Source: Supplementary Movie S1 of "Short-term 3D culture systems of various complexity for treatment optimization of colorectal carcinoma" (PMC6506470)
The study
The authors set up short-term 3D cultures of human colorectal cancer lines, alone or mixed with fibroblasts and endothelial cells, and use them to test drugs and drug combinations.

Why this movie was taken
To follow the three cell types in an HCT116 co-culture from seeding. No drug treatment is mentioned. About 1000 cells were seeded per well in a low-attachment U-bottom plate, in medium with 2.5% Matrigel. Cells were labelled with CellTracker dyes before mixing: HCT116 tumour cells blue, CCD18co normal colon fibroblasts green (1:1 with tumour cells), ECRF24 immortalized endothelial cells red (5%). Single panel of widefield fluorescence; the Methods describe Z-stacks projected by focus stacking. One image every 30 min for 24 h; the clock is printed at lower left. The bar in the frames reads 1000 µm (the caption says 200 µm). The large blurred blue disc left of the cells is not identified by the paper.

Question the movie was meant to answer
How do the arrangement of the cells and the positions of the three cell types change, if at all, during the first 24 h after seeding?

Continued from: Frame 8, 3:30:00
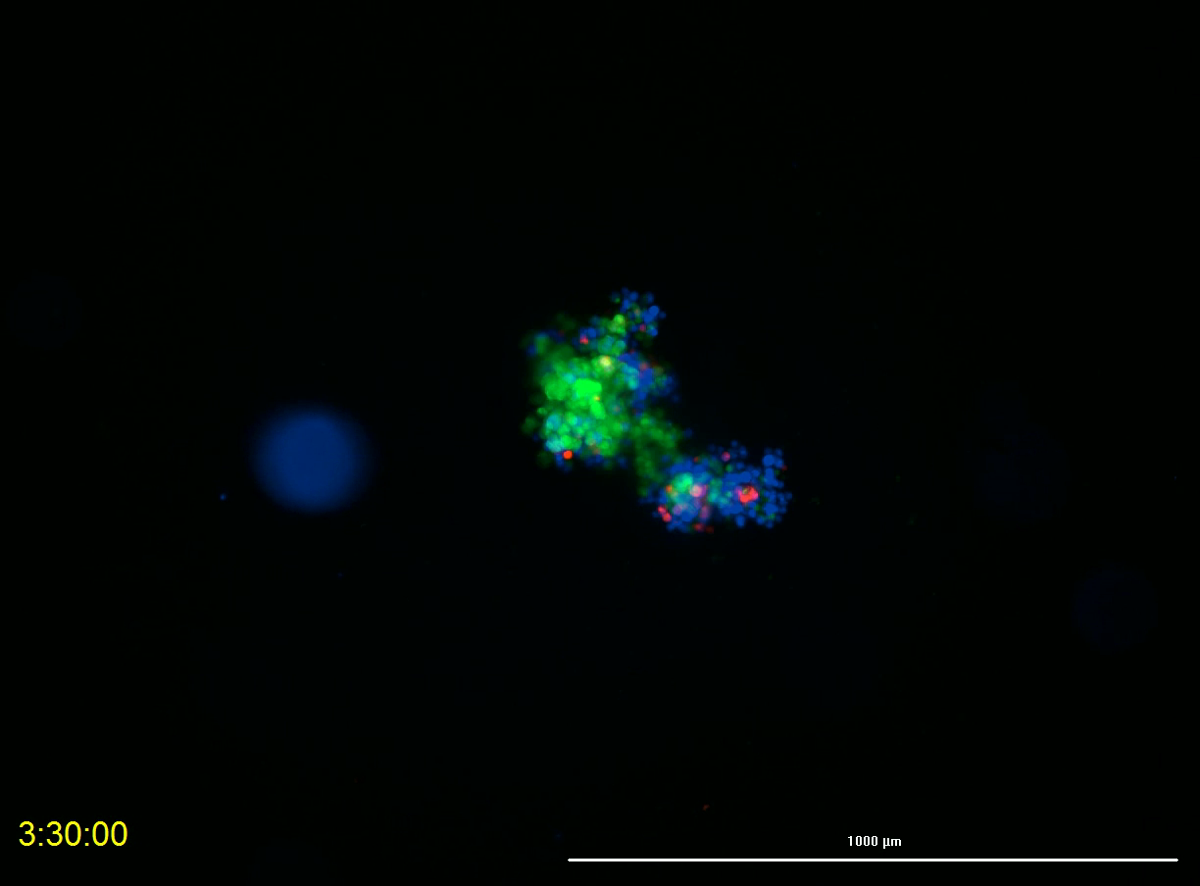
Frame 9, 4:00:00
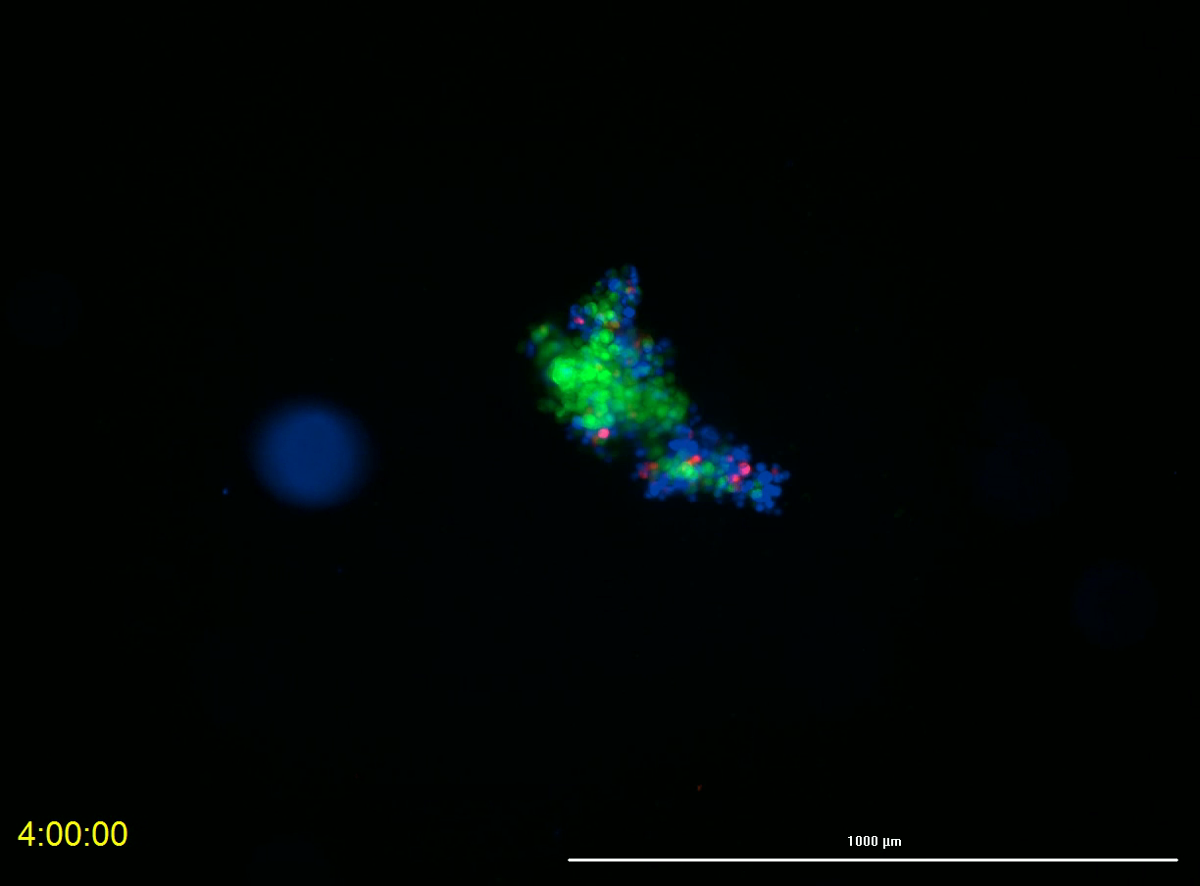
The aggregate is reinforcing the fibroblast link between its lobes rather than shrinking overall: its longest span stays near 500-520 µm. The stretched bridge has shortened and broadened to roughly 100 µm, so its fibroblasts now merge with the upper lobe and directly abut the tumour-rich lobe. The upper lobe's lower corner swung about 60 µm toward the join, still carrying its endothelial cell. This is more than the slight shift of the whole view. Fibroblast contraction and new contacts would explain it, though rotation or settling could help.

The tumour-rich lobe has become a slimmer, tilted band, its two clumps now more continuous. The fibroblast knot appears drawn out into a central streak flanked by tumour cells, and the compact endothelial clump now shows as separate cells. This weakens the case for a stable fibroblast core; the knot was probably a fold. At the top, a tumour-rich tip projects further, so compaction remains uneven, without clear sorting.

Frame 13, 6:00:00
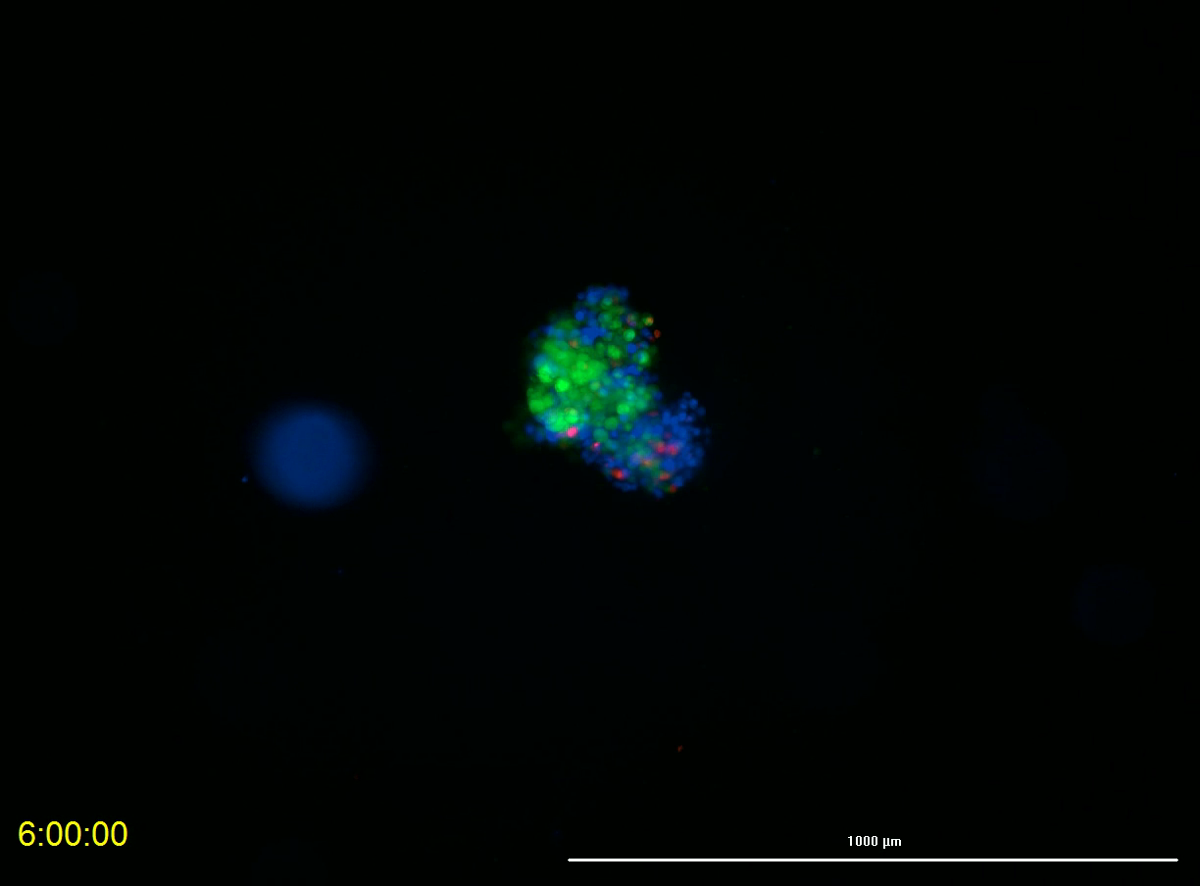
The aggregate is rounding up: its two lobes are fusing and losing their projections. It first stretches slightly, to about 530 µm, then shortens to about 445 µm within half an hour and to roughly 370 µm by 6:00. The tumour-rich lobe briefly forks at its free end, then closes into a rounded cap, its tip drawing in about 130 µm. The join broadens to roughly 150 µm, and the tumour-rich top spike folds into a blunt cap. Tension across linked cells would pull in tips and smooth edges this way. Settling in the well may help, but the neck now survives reshaping that tore earlier joins.

Tumour cells are packing closely, supporting stronger contacts there too. Fibroblasts still reach the outer left edge, while endothelial cells mostly ride with their lobes; some blur, probably as they are buried. The fibroblast-rich and tumour-rich halves persist, so compaction has outpaced any sorting.

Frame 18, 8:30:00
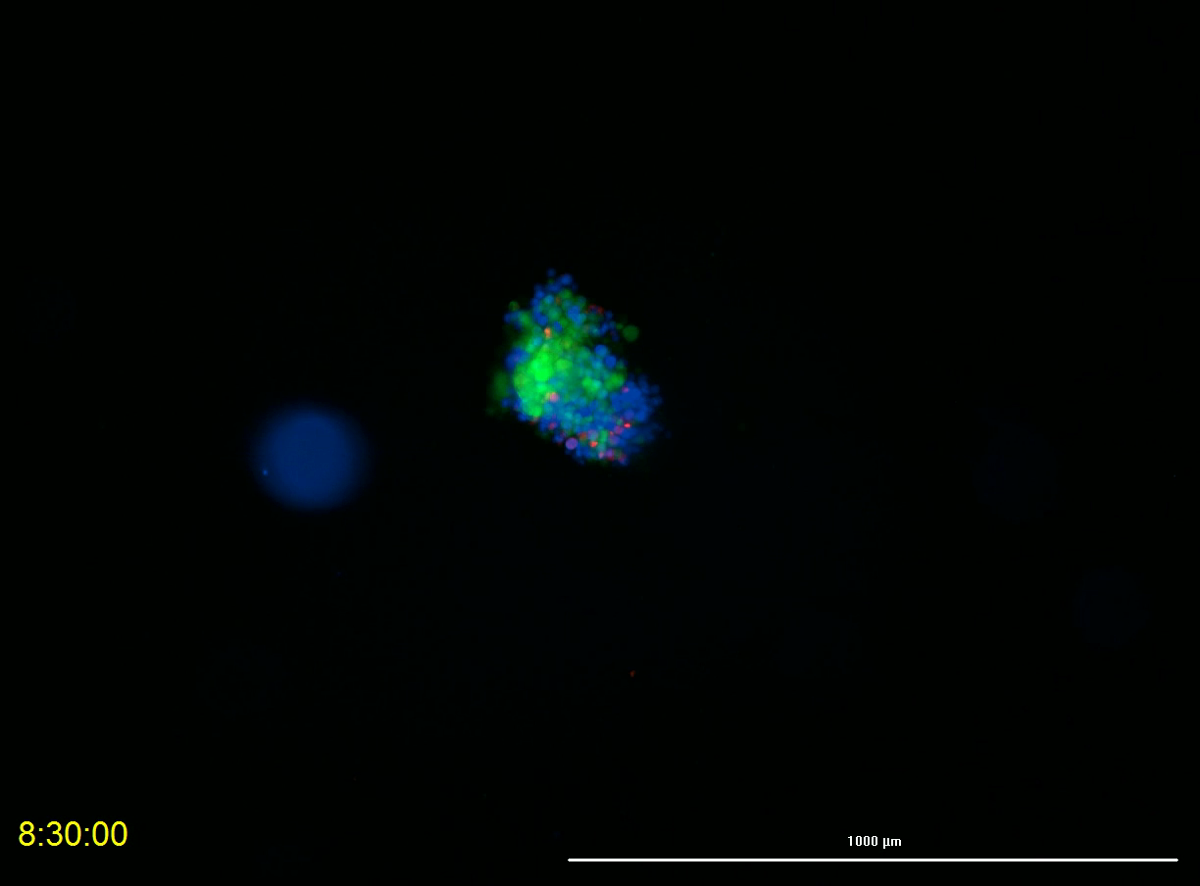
The aggregate is now consolidating slowly rather than folding. Its longest span falls only from about 370 to 345 µm in two and a half hours, and the neck holds throughout. At 6:30 the upper lobe briefly hooks over and deepens the side notch. From 7:00 the notch opens out and becomes shallower, so the two lobes merge into a blunt wedge. Stronger contacts and cortical tension would smooth a cleft this way, though slow turning also changes the outline. The whole mass drifts roughly 70 µm. A loose endothelial-labelled speck moves the same general way but about twice as far, closing by roughly 95 µm, while a loose tumour-labelled speck on another side moves the opposite way, also toward the mass. Loose material is therefore converging, as settling toward the well's low point or pulling through the dilute Matrigel would do.

Fibroblasts in the upper lobe blur into a denser bright core, consistent with packing and stacking. Tumour signal increasingly overlaps the lower side of that core in projection, so the two halves are coming to lie over one another. Tumour cells now show along the left flank, but a dim fibroblast patch remains outside them, so this may be rolling rather than sorting. A corner endothelial cell now lies slightly inward, while the others stay in the tumour-rich lobe, shifted toward its lower edge. A few cells still protrude, so rounding is incomplete.

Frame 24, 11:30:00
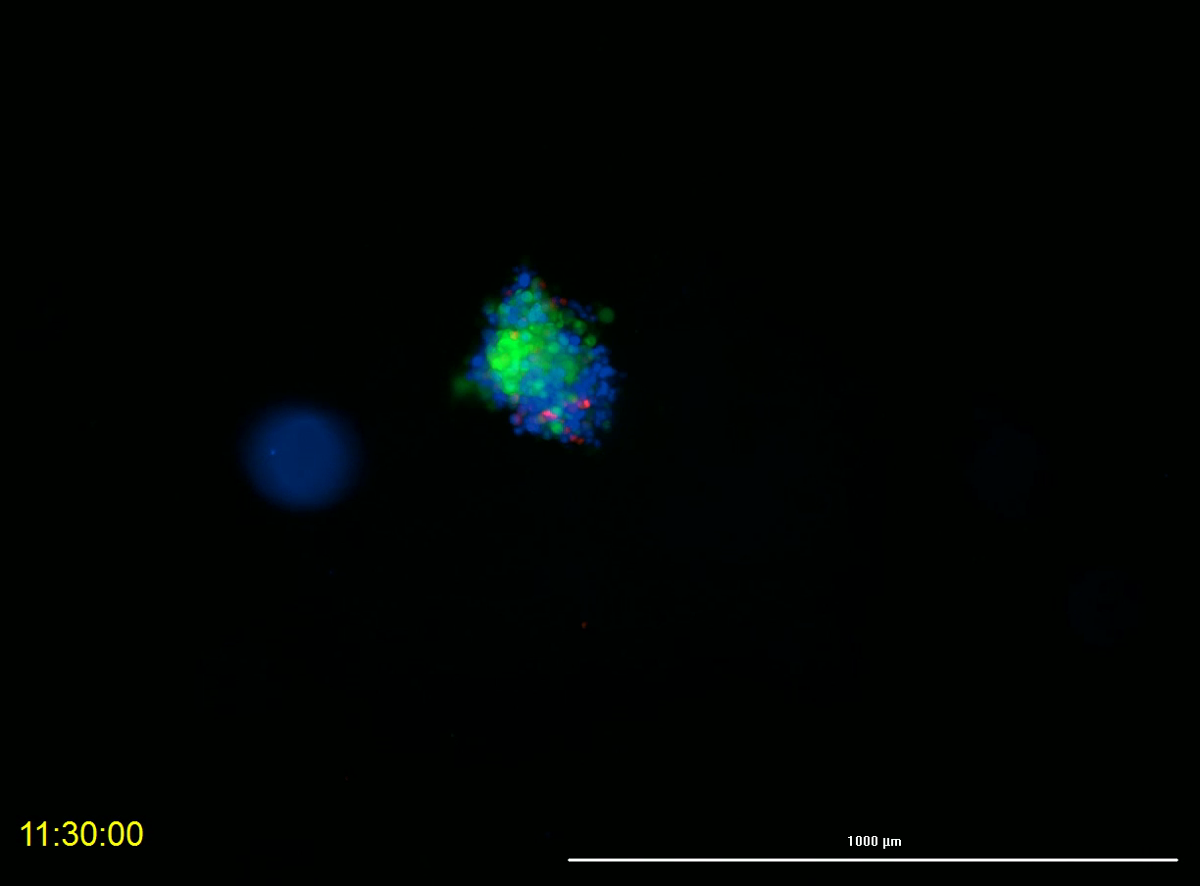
The aggregate is still consolidating, but slowly: the tumour-rich lobe is being drawn into a single body with the fibroblast-rich half. Its long axis falls only from about 345 to 315 µm in three hours. The tumour cells bulge as a knob at 9:00, loosen along that edge by 9:30-10:00, then settle into a rounder flank that fills the angle between the lobes. Strengthening contacts and cortical tension would erase a shoulder this way, though slow turning probably contributes. The whole mass drifts roughly 55 µm, while the loose endothelial-labelled speck travels about twice that and closes by another 60 µm, so settling or pulling through matrix continues.

The brightest part of the fibroblast core keeps its place at the left, but tumour signal now covers much of its lower and inner side, so the fibroblast-rich and tumour-rich halves overlap more than they lie side by side. Tumour cells also line much of the rim. A dim fibroblast patch still projects outside them and the tumour-rich top tip persists, so this is not a sorted core and shell. Endothelial cells at the lower end regroup locally and some shift slightly inward. One in the centre fades, perhaps through burial or focus. None spreads into a visible network.

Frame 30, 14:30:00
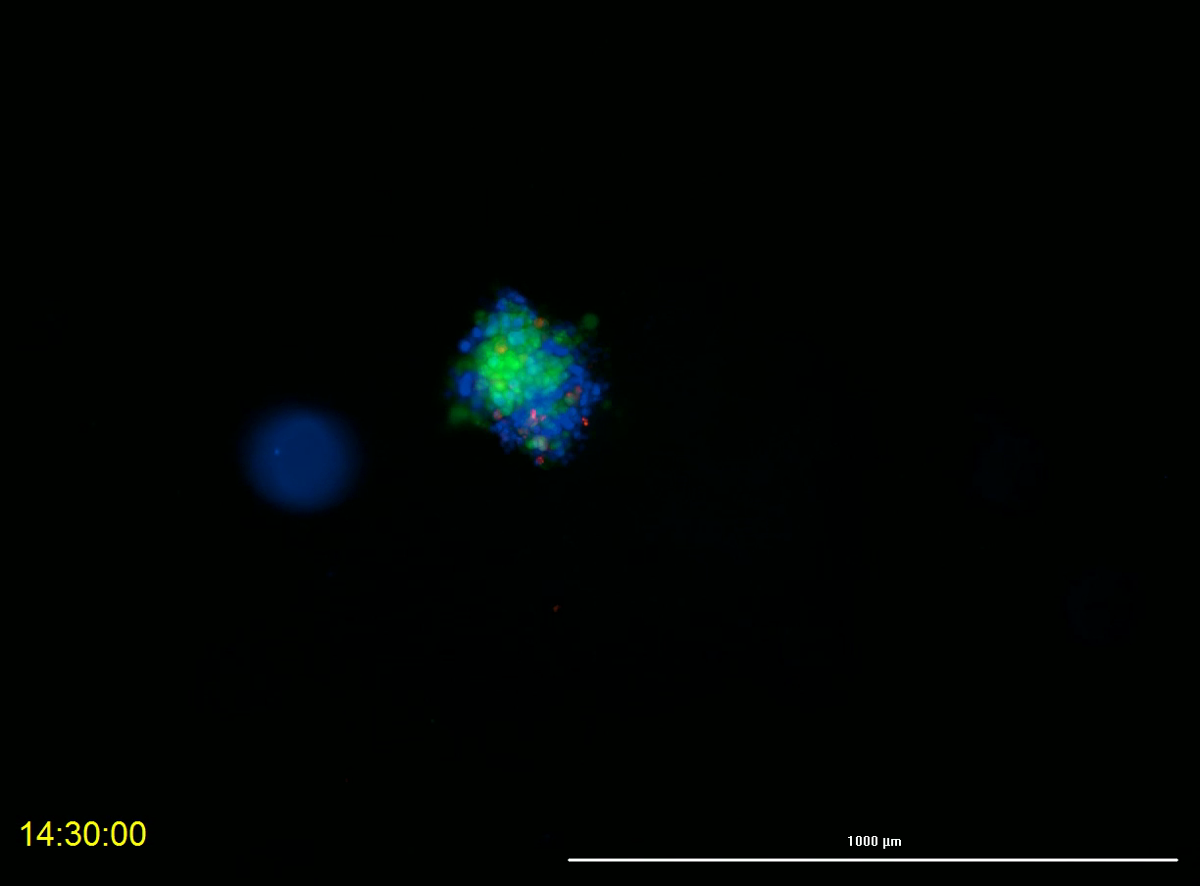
The aggregate is now a single compact but still rough body, and its cells are making small local adjustments rather than moving as lobes. Its long axis shortens only from about 315 to 300 µm in three hours, and the top tip becomes blunter, consistent with contacts and cortical tension slowly smoothing the surface. Tumour cells along the left flank look more prominent beside the bright fibroblast core, but fibroblasts still protrude at both sides. That weakens any claim of a completed tumour-cell shell.

Endothelial cells stay mainly in the tumour-rich lower half, without forming a visible network. Their signal breaks from a few compact clumps into smaller, scattered points, through separation, partial burial or perhaps cell damage; the dye cannot distinguish these.

The aggregate and the loose endothelial-labelled speck approach each other by roughly 50 µm, moving in opposite vertical directions, while the tumour-labelled speck beside the mass hardly moves. Settling toward the well's low point or pulling through the dilute Matrigel could bring them together.

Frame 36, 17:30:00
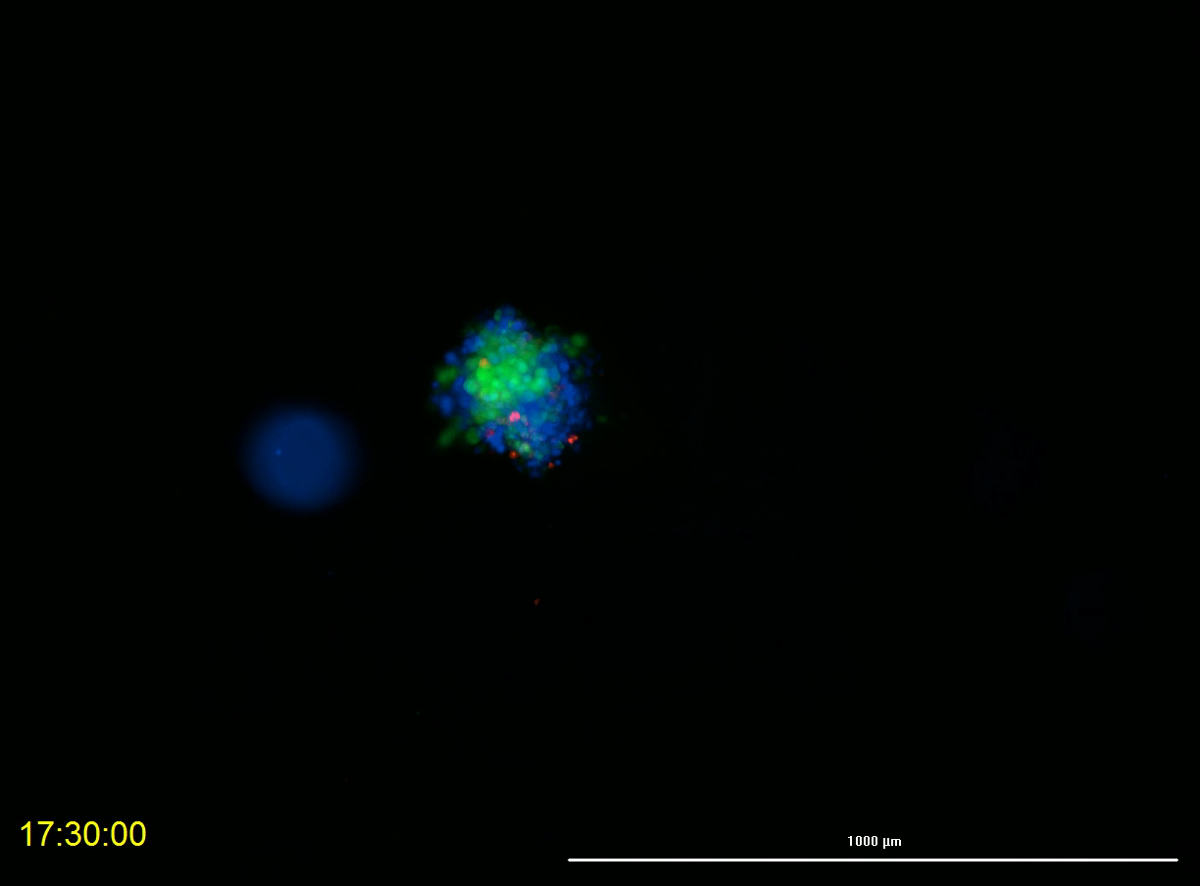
The aggregate has nearly stopped compacting and is holding a rough shape. Its long axis shortens only from about 300 to 280 µm in three hours while its width stays near 255-265 µm, so it becomes slightly rounder. Cell contacts and cortical tension now probably come close to balancing the cells' resistance to further packing, although growing depth or slow turning could also hide some change. Rearrangement has not ceased: the left flank comes to stand 15-20 µm farther from the bright core while the opposite side draws about 20 µm closer, as slow turning or shifting of cells around the core would do.

The bright fibroblast core persists, but dim fibroblasts still lie outside the tumour cells on the left flank and upper right, and the left flank has loosened into separate bumps. The tumour cells therefore still form no continuous shell. Endothelial cells remain in the tumour-rich lower half: one near the edge keeps its place, while a nearby group fades, perhaps buried. The central clump alternates between one and two bright points, so stable regrouping is not established.

The aggregate and the loose endothelial-labelled speck both shift sideways while closing by another 30 µm or so. The tumour-labelled speck stays put, so this is not one drift shared by everything.

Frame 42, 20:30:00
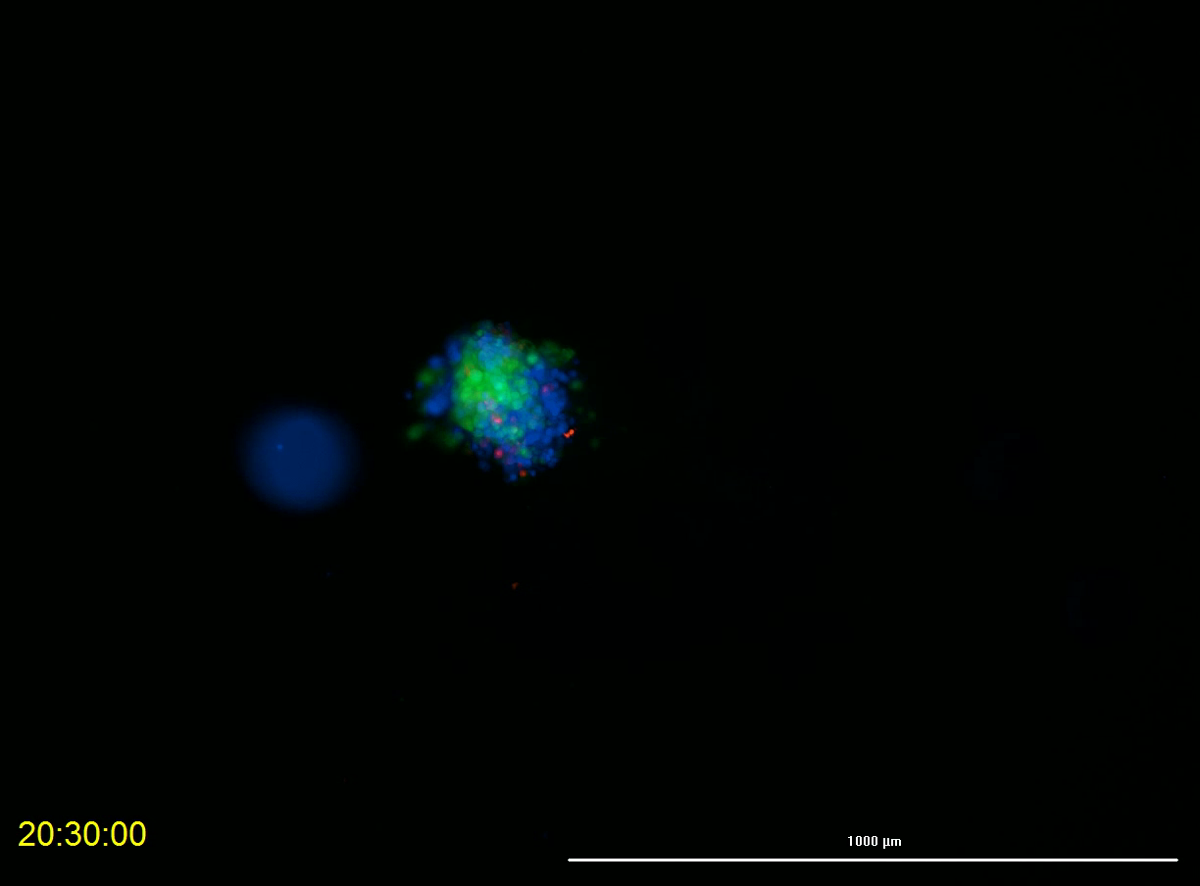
The aggregate has stopped rounding steadily: its main body still settles slightly while its left flank spreads. Its height falls from about 280 to 260 µm, but its width, counting the dim outer cells, grows from about 265 to 290 µm as tumour cells and dim fibroblasts stand farther from the bright core. Weak attachment at this edge, or slow turning that exposes it, could explain the spread. Fibroblasts outside tumour cells still argue against a finished core and shell. On the opposite side, two or three faint fibroblast-labelled spots now lie off the rim, up to about 50 µm away; they may be loosely held or shed cells.

An endothelial pair at the lower right stands off the rim from 18:00 to 19:00, then lies back against it by 19:30, slightly higher. It probably stayed tethered and was pulled back, though turning could look the same. The central endothelial clump breaks into dimmer points from 19:00, by rearrangement, burial or damage. No network is visible.

The aggregate and the loose endothelial-labelled speck move left together while closing vertically by nearly 40 µm, again suggesting mainly passive movement plus settling or matrix pulling.

